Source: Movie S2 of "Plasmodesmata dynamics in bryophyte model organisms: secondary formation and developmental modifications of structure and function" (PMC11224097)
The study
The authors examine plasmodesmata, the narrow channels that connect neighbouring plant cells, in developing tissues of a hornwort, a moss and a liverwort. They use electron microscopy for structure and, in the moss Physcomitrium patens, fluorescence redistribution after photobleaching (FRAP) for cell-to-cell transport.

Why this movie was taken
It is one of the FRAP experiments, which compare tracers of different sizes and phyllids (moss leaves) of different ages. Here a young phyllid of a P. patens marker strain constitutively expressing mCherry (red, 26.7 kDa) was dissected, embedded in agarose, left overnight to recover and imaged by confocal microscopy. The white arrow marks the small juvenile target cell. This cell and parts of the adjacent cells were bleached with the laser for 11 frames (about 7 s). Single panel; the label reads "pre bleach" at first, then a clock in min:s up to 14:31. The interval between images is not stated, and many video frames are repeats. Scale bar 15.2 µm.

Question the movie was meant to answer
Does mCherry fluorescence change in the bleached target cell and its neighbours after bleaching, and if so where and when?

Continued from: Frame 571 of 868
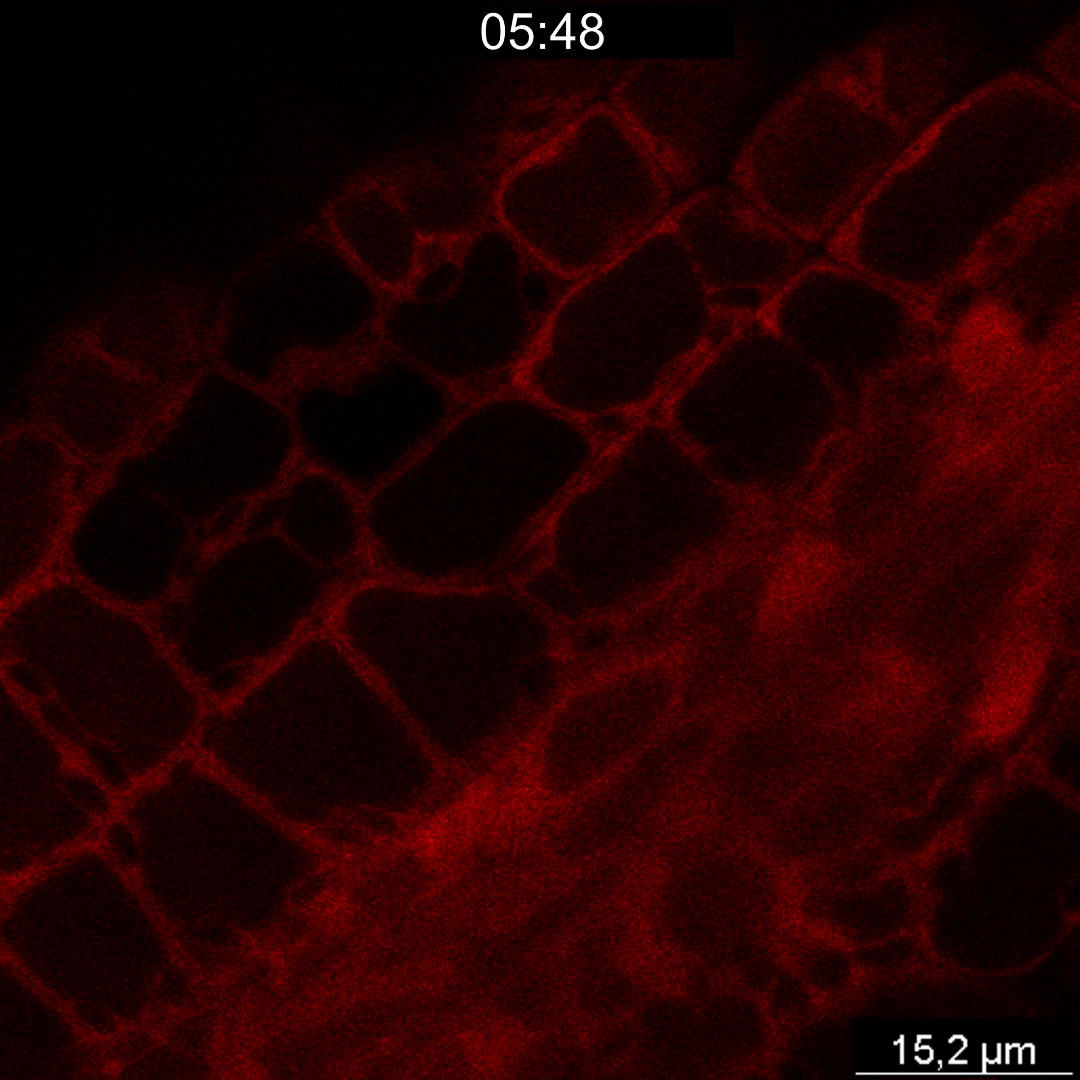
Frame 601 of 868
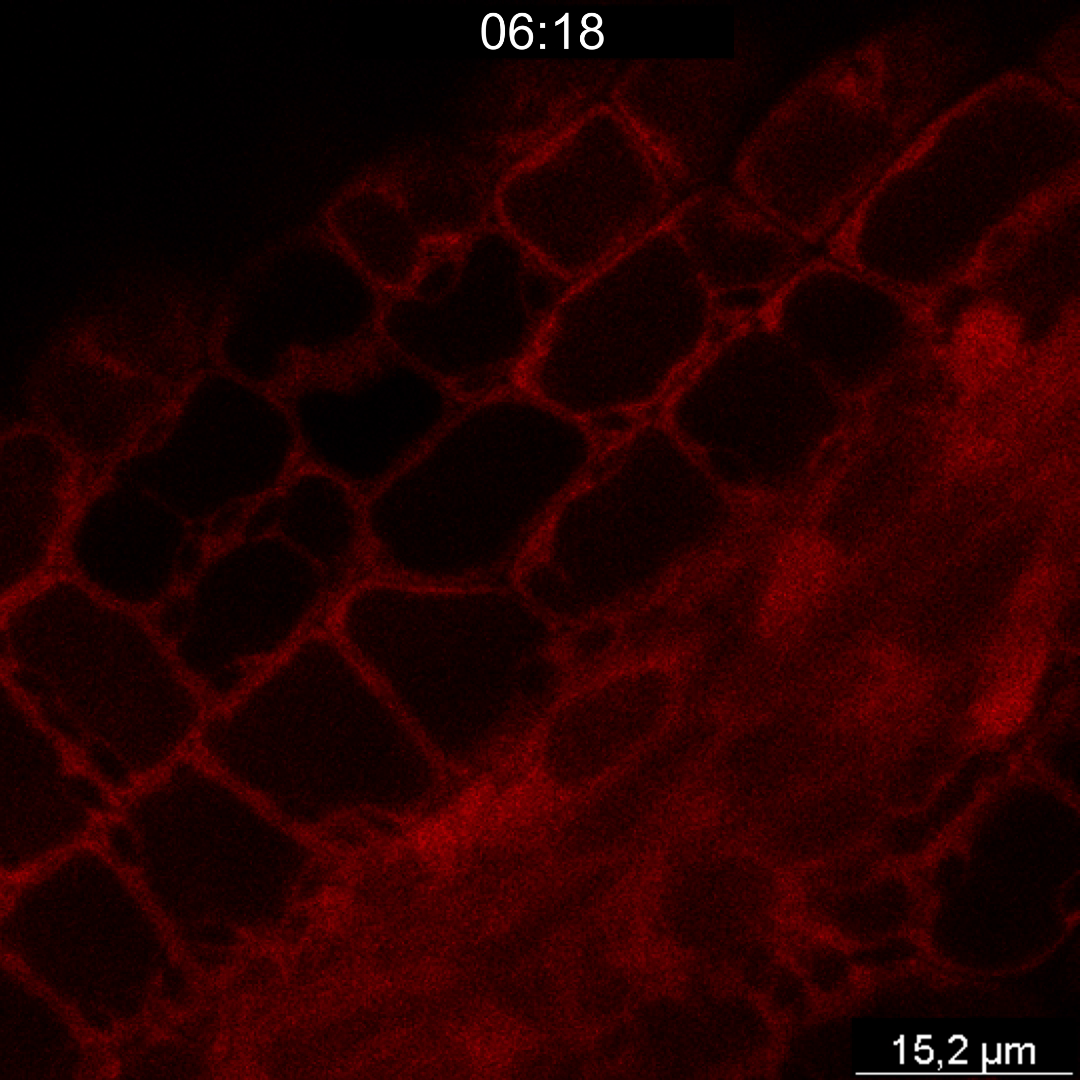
The target cell holds its partly recovered mCherry at 6:18, but this 30 s interval adds no clear gain. The band along its outer edge keeps its diffuse texture and about the same brightness. It pushes into the target's vacuole and gives it a notched outline, so at least part of the band is probably the target's own thicker cytoplasm. The thinner layer on its side of the inner wall also persists at about a third of its former brightness, beside a stronger layer in the neighbour.

The edge cell outside the target has a slightly more traceable border, which fits slow import there too. Meanwhile the cytosol between the bright edge cell and its dimmed neighbour has gathered into a brighter strand above the inner oval, and probable chloroplasts sharpen in unbleached cells nearer the inner tissue. Organelle movement and slight focal drift therefore still affect local brightness, but they do not readily explain a recovery that persists on several sides of the target.

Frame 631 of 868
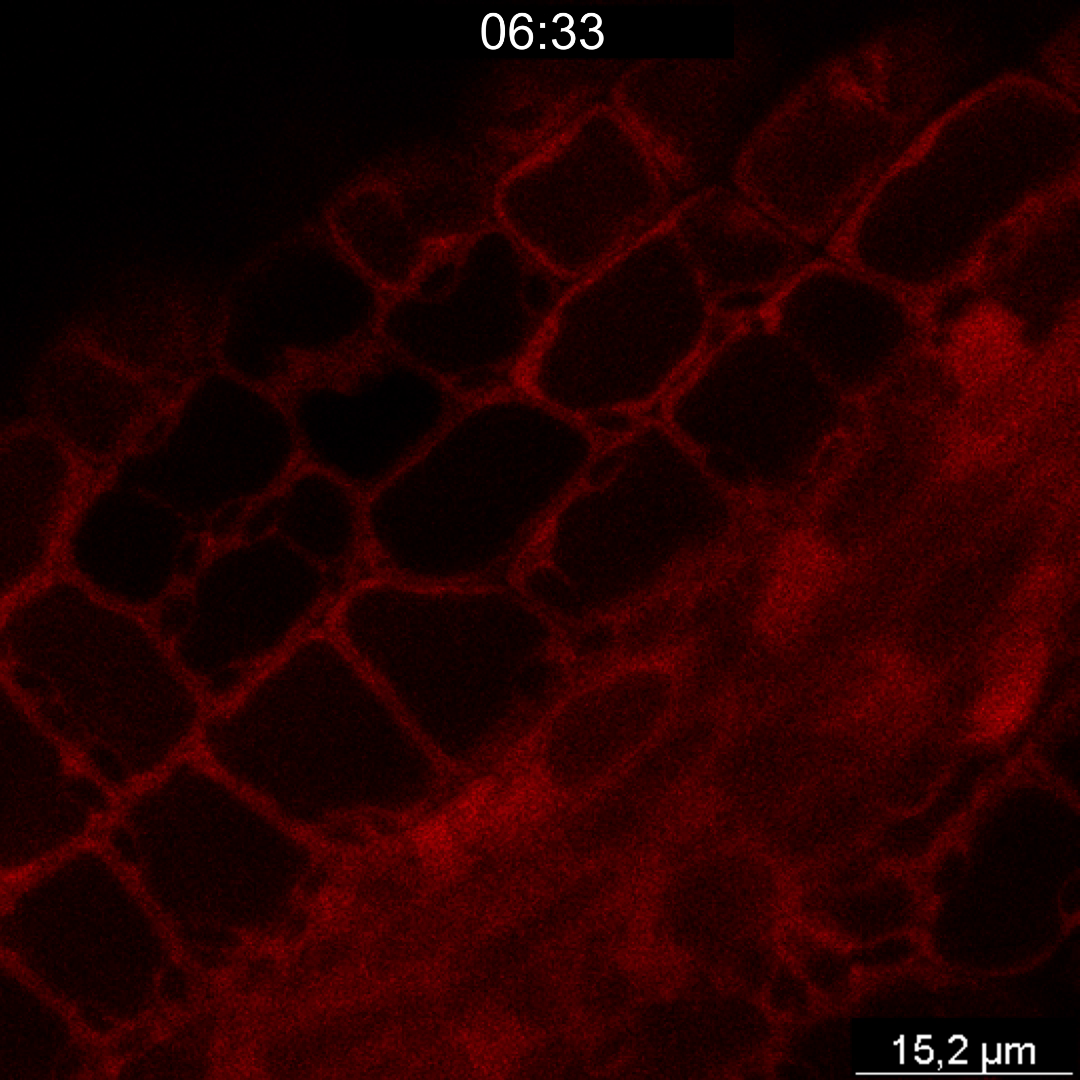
The target cell shows no further clear mCherry gain at 6:33, only 15 s after the last image. The cytoplasmic band notching its vacuole and the weaker layer along its inner wall are about as bright as before, so its partial recovery is holding. The edge cell outside it has a border that varies a little with focus but remains traceable, where just after the bleach it was almost dark.

Several unbleached edge cells have dimmed and blurred, while probable chloroplasts and cytosol sharpen where cells meet the inner tissue. Opposite changes on the two sides fit a slight focal shift better than protein moving between cells, though organelles may also be drifting.

In the dimmed neighbour on the side away from the bulging chloroplast, the faint fold between the vacuole lobes again reaches nearly all the way across, so its incomplete state since 4:18 was probably a temporary departure from the plane or a reversible rearrangement. The steps between dimmed and bright cells persist, still consistent with slow plasmodesmatal exchange.

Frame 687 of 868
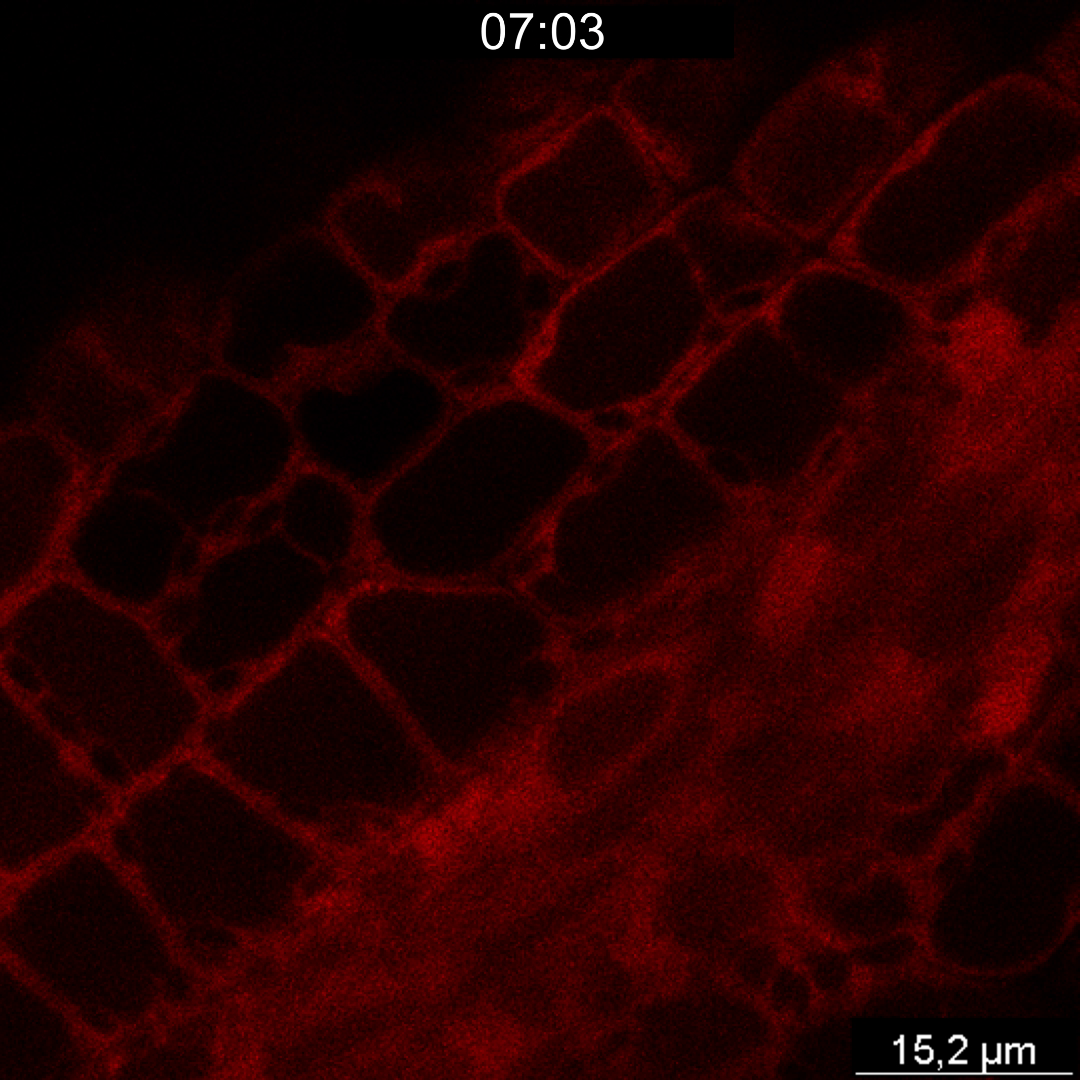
The target cell shows no clear further mCherry gain by 7:03 but keeps what it has recovered. The cytoplasmic band notching its vacuole is nearly unchanged in brightness, and its own layer along the inner wall can still be told from the neighbour's stronger one. Any net entry through plasmodesmata over these 30 s is too small to separate from noise. Its vacuole region remains the darkest. The edge cell outside it also has a dark vacuole, ringed by a faint border.

The dimmed neighbours retain enough mCherry to reveal their own cytoplasm. The fold between the vacuole lobes of one now bows around one lobe, so it is a moving structure rather than noise, and a thin cytosolic boundary below the rounded compartment under the target is clearer. In the bright edge cell, the strand around a vacuole lobe now ends in a free hook, probably by retracting or leaving the plane. These local changes fit cytoplasmic movement with slight focal drift, without requiring transport between cells.

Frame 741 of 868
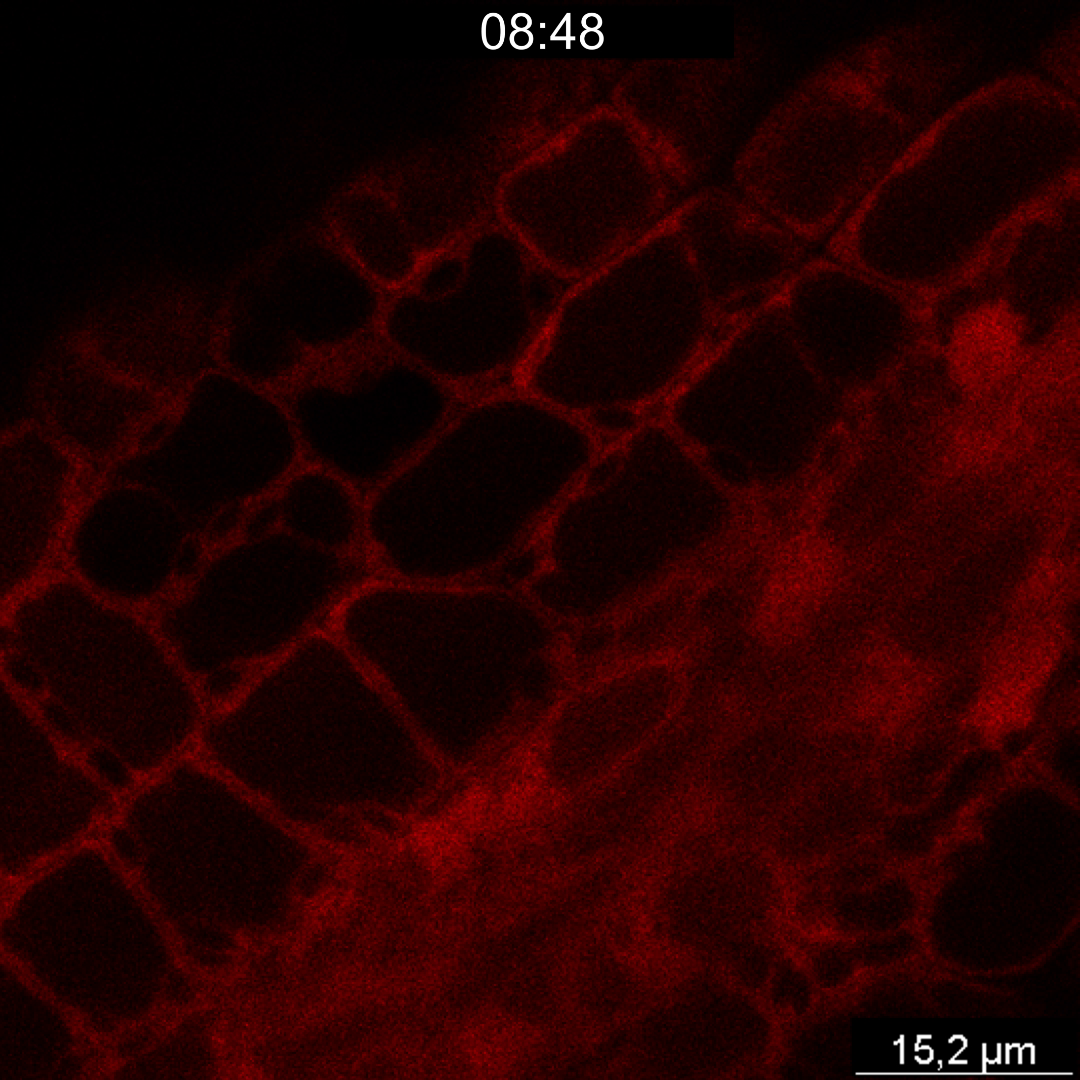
The target cell has regained somewhat more mCherry by 8:48. The cytoplasmic band notching its vacuole is diffuse and continuous, close in brightness to its dimmed neighbours' rims, whereas just after the bleach only separate ovals glowed there. A second cytosolic layer along its inner wall, about a third of its former brightness, shows the gain on another side. This slow build-up over minutes fits import through plasmodesmata better than mixing within a cell. New synthesis is a weaker explanation: in yeast, maturation after bleaching restored only about 5% of mCherry, with a time constant near 17 min (PMC5802385), although moss cells may differ. The edge cell outside has a clearer outer border too.

In the dimmed neighbour with two vacuole lobes, the fold now closes around one lobe as a thin, rounded cytosolic boundary, supporting a real fold or strand that reshapes or moves through the plane. The bright edge cell's hooked strand again nearly encloses its lobe. In the unbleached inner tissue, a probable nucleus has become rounder and more sharply defined, so focal drift probably continues and limits any reading of small brightness gains.

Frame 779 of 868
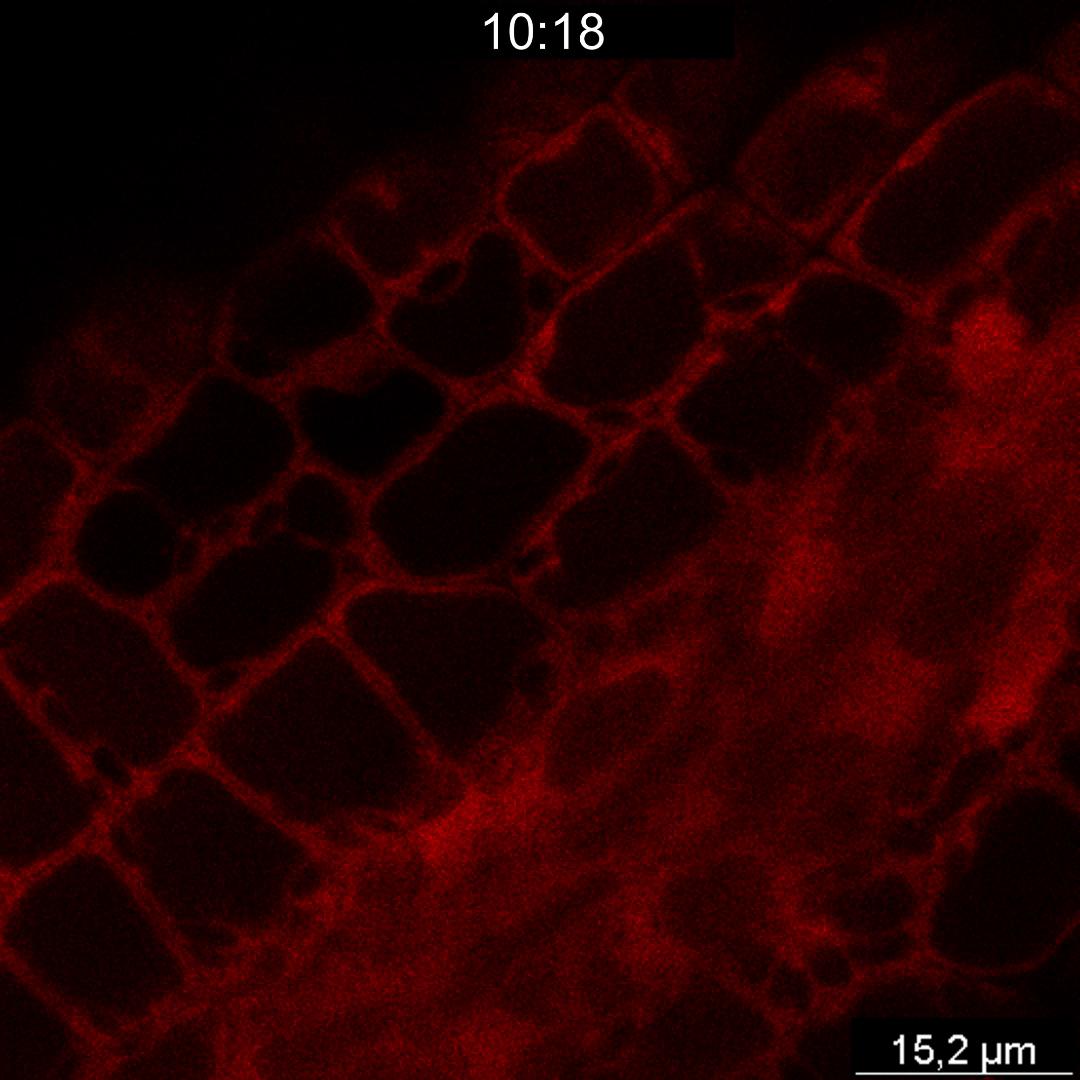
The target cell gains further mCherry by 10:18. The cytoplasmic band notching its vacuole is brighter than at 8:48, and the layer on its side of the inner wall has strengthened to about 40% of its former brightness, while the inner neighbour's layer also rises. Cells farther from the bleach show no matching rise along their walls, so a general increase in signal is not enough. Import through plasmodesmata by way of the neighbours fits best.

The edge cell outside the target now shows a dark oval, probably a chloroplast, set off from its vacuole by a faint strip of cytosol at the corner nearest the dimmed neighbour. Together with its strengthening outer border, that strip suggests this cell also holds some mCherry again, though reorganised cytoplasm may have made it easier to see.

Cytoplasm elsewhere is still moving. The bright edge cell's strand has opened again into a hook, joining its vacuole lobe to a wider space. In unbleached cells toward the inner tissue, the cytosol along a shared wall becomes uneven around a probable chloroplast, mostly after 9:33. Brightening there cannot be bleach recovery, so local redistribution or focus must explain it.

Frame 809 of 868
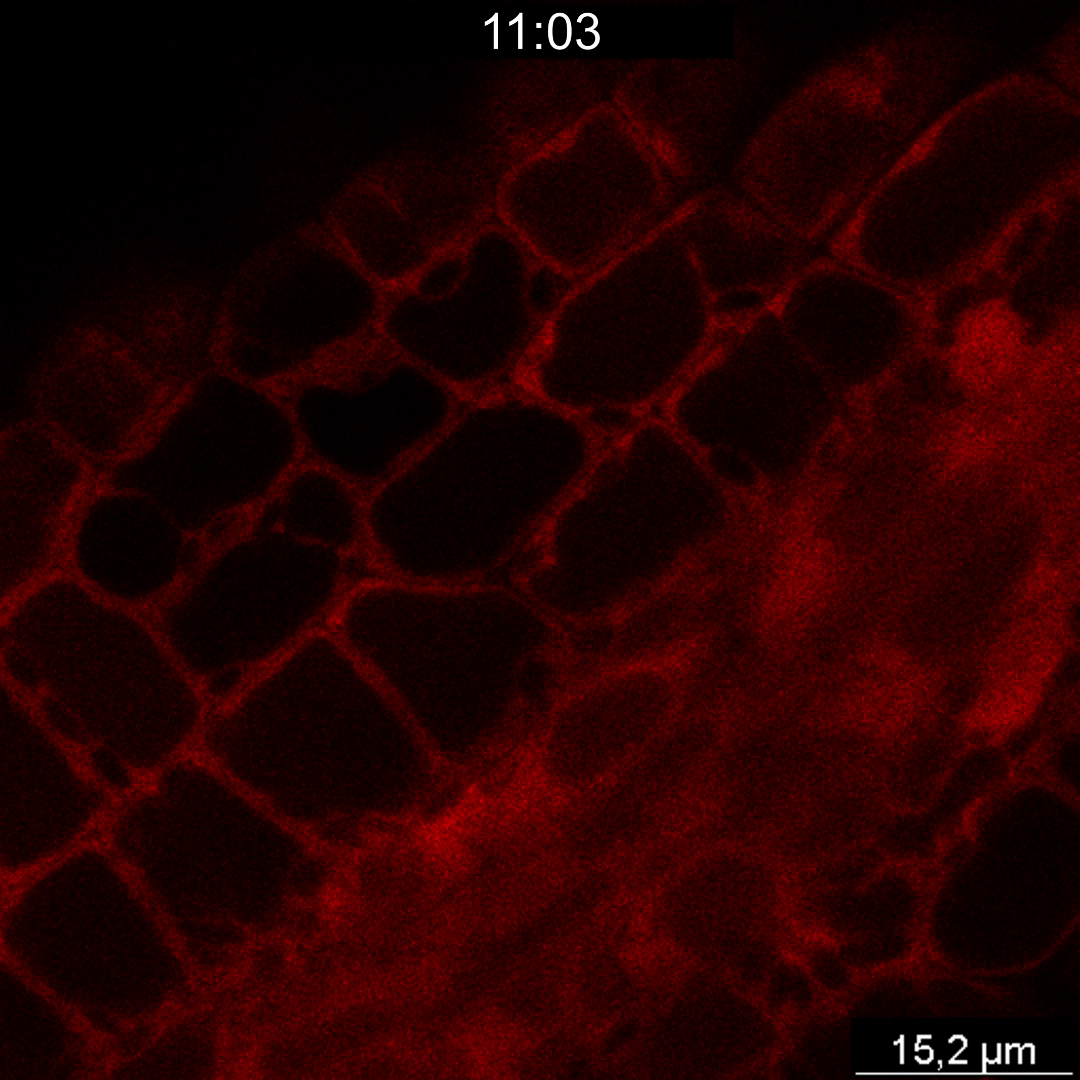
The target cell keeps its regained mCherry but adds no clear amount by 11:03. The cytoplasmic band notching its vacuole is continuous and about as bright as at 10:18, and the layer along its inner wall holds at a little under half its former brightness. Its vacuole remains the darkest, although it too is less black than just after the bleach. Any net import through plasmodesmata over these 45 s is therefore small, as expected if the difference from the neighbours that drives it is shrinking.

The edge cell outside the target now shows a hazier, more traceable border along its outer side, and its probable chloroplast is still set off from the vacuole. This strengthens the case that it holds some mCherry again, although a focal shift could expose more peripheral cytosol.

Cytoplasm elsewhere keeps rearranging. The bright edge cell's hook has become a straighter strand, and the rounded vacuole lobe of the dimmed neighbour has a more complete cytosolic boundary. Toward the inner tissue, one probable chloroplast loses its dark outline while another sharpens, consistent with organelle movement plus slight focal drift.

